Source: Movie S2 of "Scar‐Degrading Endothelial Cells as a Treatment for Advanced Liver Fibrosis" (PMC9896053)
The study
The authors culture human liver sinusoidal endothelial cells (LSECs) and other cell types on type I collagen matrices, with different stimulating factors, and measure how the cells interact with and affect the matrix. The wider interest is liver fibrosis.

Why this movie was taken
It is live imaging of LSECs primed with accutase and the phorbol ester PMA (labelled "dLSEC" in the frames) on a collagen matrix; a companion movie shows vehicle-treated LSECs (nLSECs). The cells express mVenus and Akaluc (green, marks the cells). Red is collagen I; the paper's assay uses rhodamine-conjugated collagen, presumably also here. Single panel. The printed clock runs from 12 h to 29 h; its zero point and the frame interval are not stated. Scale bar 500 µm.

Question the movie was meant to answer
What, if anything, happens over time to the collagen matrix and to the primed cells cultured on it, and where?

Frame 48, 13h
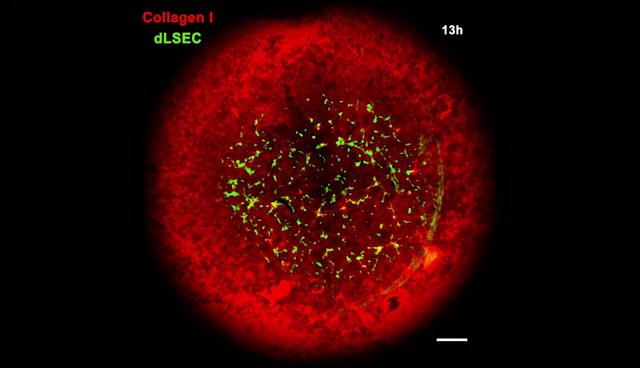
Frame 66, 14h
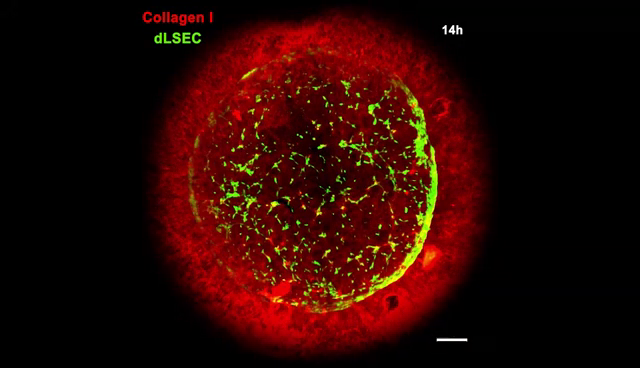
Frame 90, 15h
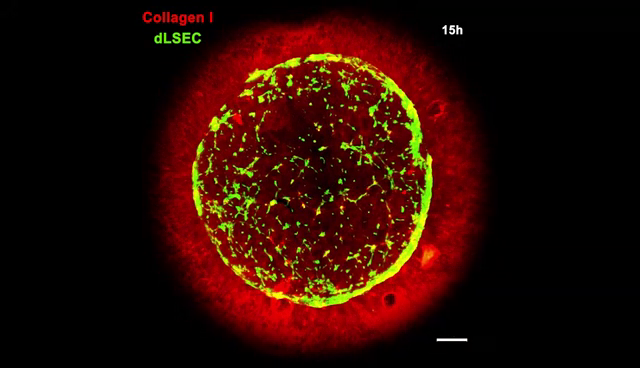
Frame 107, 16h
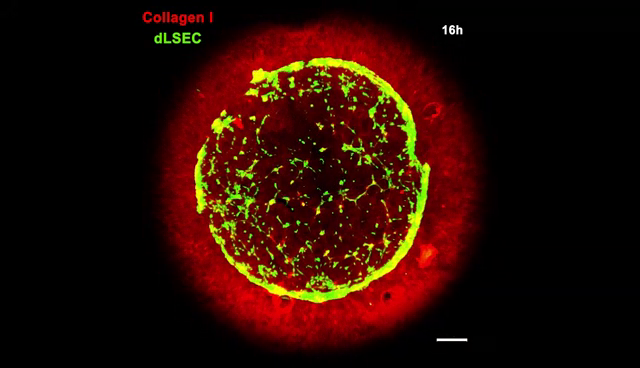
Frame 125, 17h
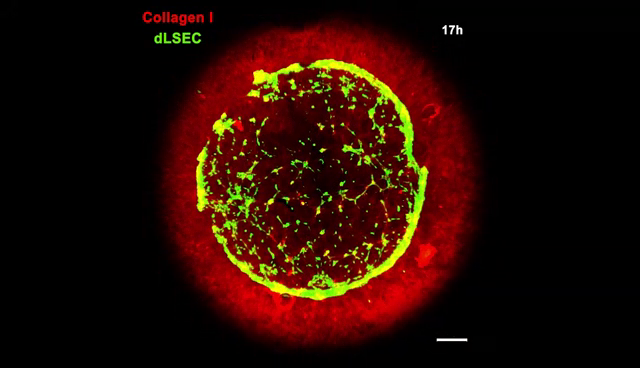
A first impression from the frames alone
The collagen limit retreats at a roughly steady rate for about 14 h and keeps going after the cell rim stalls. Seen: the kymograph limit is close to a straight slope. It sharpens as it retreats, crosses a bright patch that stays nearly still, and stops at an even circle about 3.7 mm wide. The cell rim slows after 21 h, but the limit does not. Inference: inward towing cannot explain the late part. A thick gel losing height at a near-constant rate would shrink and sharpen its out-of-focus glow, so the limit may be an accidental readout of gel thickness. Zero-order loss would suggest erosion limited by enzyme or surface area rather than by remaining collagen.

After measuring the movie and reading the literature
Collagen edge keeps closing after cell rim stalls
In the one filmed well of primed liver endothelial cells, the outer edge of the visible collagen closed onto a fixed circle and kept going after the cell rim had nearly stopped; why it does so could not be settled because gel height was never measured.

Gel height was never measured, and two height-based optical models that could be simulated failed. The cause below is therefore inference; the motions are seen, in one primed-cell well.

The outer limit of visible collagen closes from 5.5 to 3.7 mm wide while the primed cells dissolve the gel. It moved in 22 of 22 measurable sectors in each of two intervals, against 0 of 22 in the control well. It is not steady for 14 h: speed rises from 21 to 74 µm/h by about 20 h and falls to 35 µm/h before stopping, with only 14.8-24.3 h close to straight.

The limit does outlast the cell rim, with a narrower count than first claimed. Median rim speed falls to zero by 24-26 h, but by sector the rim had stalled in 9 of 17 between 23.4 and 26.2 h; in 8 of 17 it was still creeping in. From 17.7 to 23.4 h no sector had stalled.

Collagen marks show two stages. From 13.9 to 17.7 h, marks 36 px inside the limit move at a median 0.67 of its motion, and 20 of 51 above 0.8; the median displacement, -10.9 px, nearly equals that of a uniformly shrinking simulation, -11.9 px. That speaks for real contraction early and against a still gel. From 21.5 to 25.2 h, 13 of 14 such marks move at under a quarter of the limit's motion. Rim towing alone thus cannot explain the late retreat. The 'nearly still' patch moved about 15 px first, came into focus, and was then cut off by the edge.

Two explanations are almost level. A sinking gel over a narrowing well wall fits the sharp final circle and an edge width proportional to remaining excess (r 0.99), but the wall shape is assumed and was not simulated. Early contraction followed by dissolution of the margin fits the marks, but not the circle. Plain defocus glow puts the half-maximum at 110 px, not 164; a flat gel past an opening gives a width of 49 px, not 22. Zero-order erosion does not follow.

The paper states peripheral degradation and cell contraction in words but plots no limit or height; Figure 3D seems cropped near the final circle (by eye), and Figures 1 and 2 draw a flat gel. Meniscus problems in wells are known. What remains new is a time course from one well, useful mainly as a caution until side-view height is measured.

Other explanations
1. Real in-plane contraction early, then dissolution of the margin in place (close to the authors' 'peripheral area degraded' and 'contracted together'). About 40%, nearly level with the preferred reading. For: early marks move -10.9 px against -11.9 px for uniform shrink; cells move with them; the starting disc (6.0 mm at threshold) is near a 96-well floor (about 6.4 mm, general knowledge); late marks still. Against: does not predict a sharp final circle or width proportional to excess; patch coming into focus suggests vertical change.
2. Flat gel seen obliquely past a fixed opening. About 5%. For: predicts widening with height. Against: to put the half-maximum at 165 px the model needs a width of 49 px, measured 22 px (brightness profile beyond the measured range was extrapolated).
3. Plain defocus glow of a thick gel over a 3.7 mm floor (the reader's). About 4%. Against: in simulation the half-maximum stays at or inside 110 px, measured 164 px; texture outside the circle as strong as inside (0.076-0.086 against 0.071-0.10).
4. Threshold, bleaching, drift or display artefact. About 3%. Against: relative half-maximum, stable peak until about 21 h, control 0 of 22 sectors. Caveat: after about 22 h peak red also falls.
5. Wall reflection. About 1%. Against: no mirror correlation for radii 95-133 px (0.08 or less).
6. Other or unknown geometry, about 2%.

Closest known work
Nearest: PMC9896053 (source, opened). Same: this movie, peripheral degradation and cell contraction in words. Left as new: the time course of the limit, its sharpening onto a fixed circle, and the late separation from rim and inner marks, in one well.
PMC12749810 (opened in passages): gel menisci on well walls disturb imaging in 96/384-well plates. Same: well geometry confounds gel images. Differs: no degradation or moving limit.
PMC10606370 (opened in passages): size and fluorescence of eroding microgels by confocal. Same: outline and intensity as separate readouts. Differs: chemical degradation, free swelling spheres.
PMC12166813 (opened in passages): fluorescent fibrin halo in a 96-well, lysis in real time. Differs: signal intensity, enzyme added, no cells or edge tracking.
PMC2391116 (opened in passages): endothelial cells on MMP-1-damaged collagen; fibroblasts contract damaged collagen. Differs: end-point.
PMC10265036 (opened in passages): published comment on the source; nothing on edge or height in the passages.
PMC7709630: searched inside, no matching passage. Davis-laboratory work on capillary regression with gel contraction is recalled from memory only; not returned by a check, untested.

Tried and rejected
Fixed-threshold fading, bleaching, drift (control 0 of 22 sectors). Unchained flow recovered a synthetic 0.95 shrink but could not separate edge drag; replaced by chained tracking with static and shrinking simulations. Uniform shrink rejected late, not early. Wall mirror, plain defocus and flat gel past an opening rejected; the last had been one of my preferred geometries in the first version of this report. Automatic disc finding failed once red was dim (frame 380 onward); late radii come from a check. Nine search calls gave no paper using gel-limit radius as a height readout; weak evidence of absence.

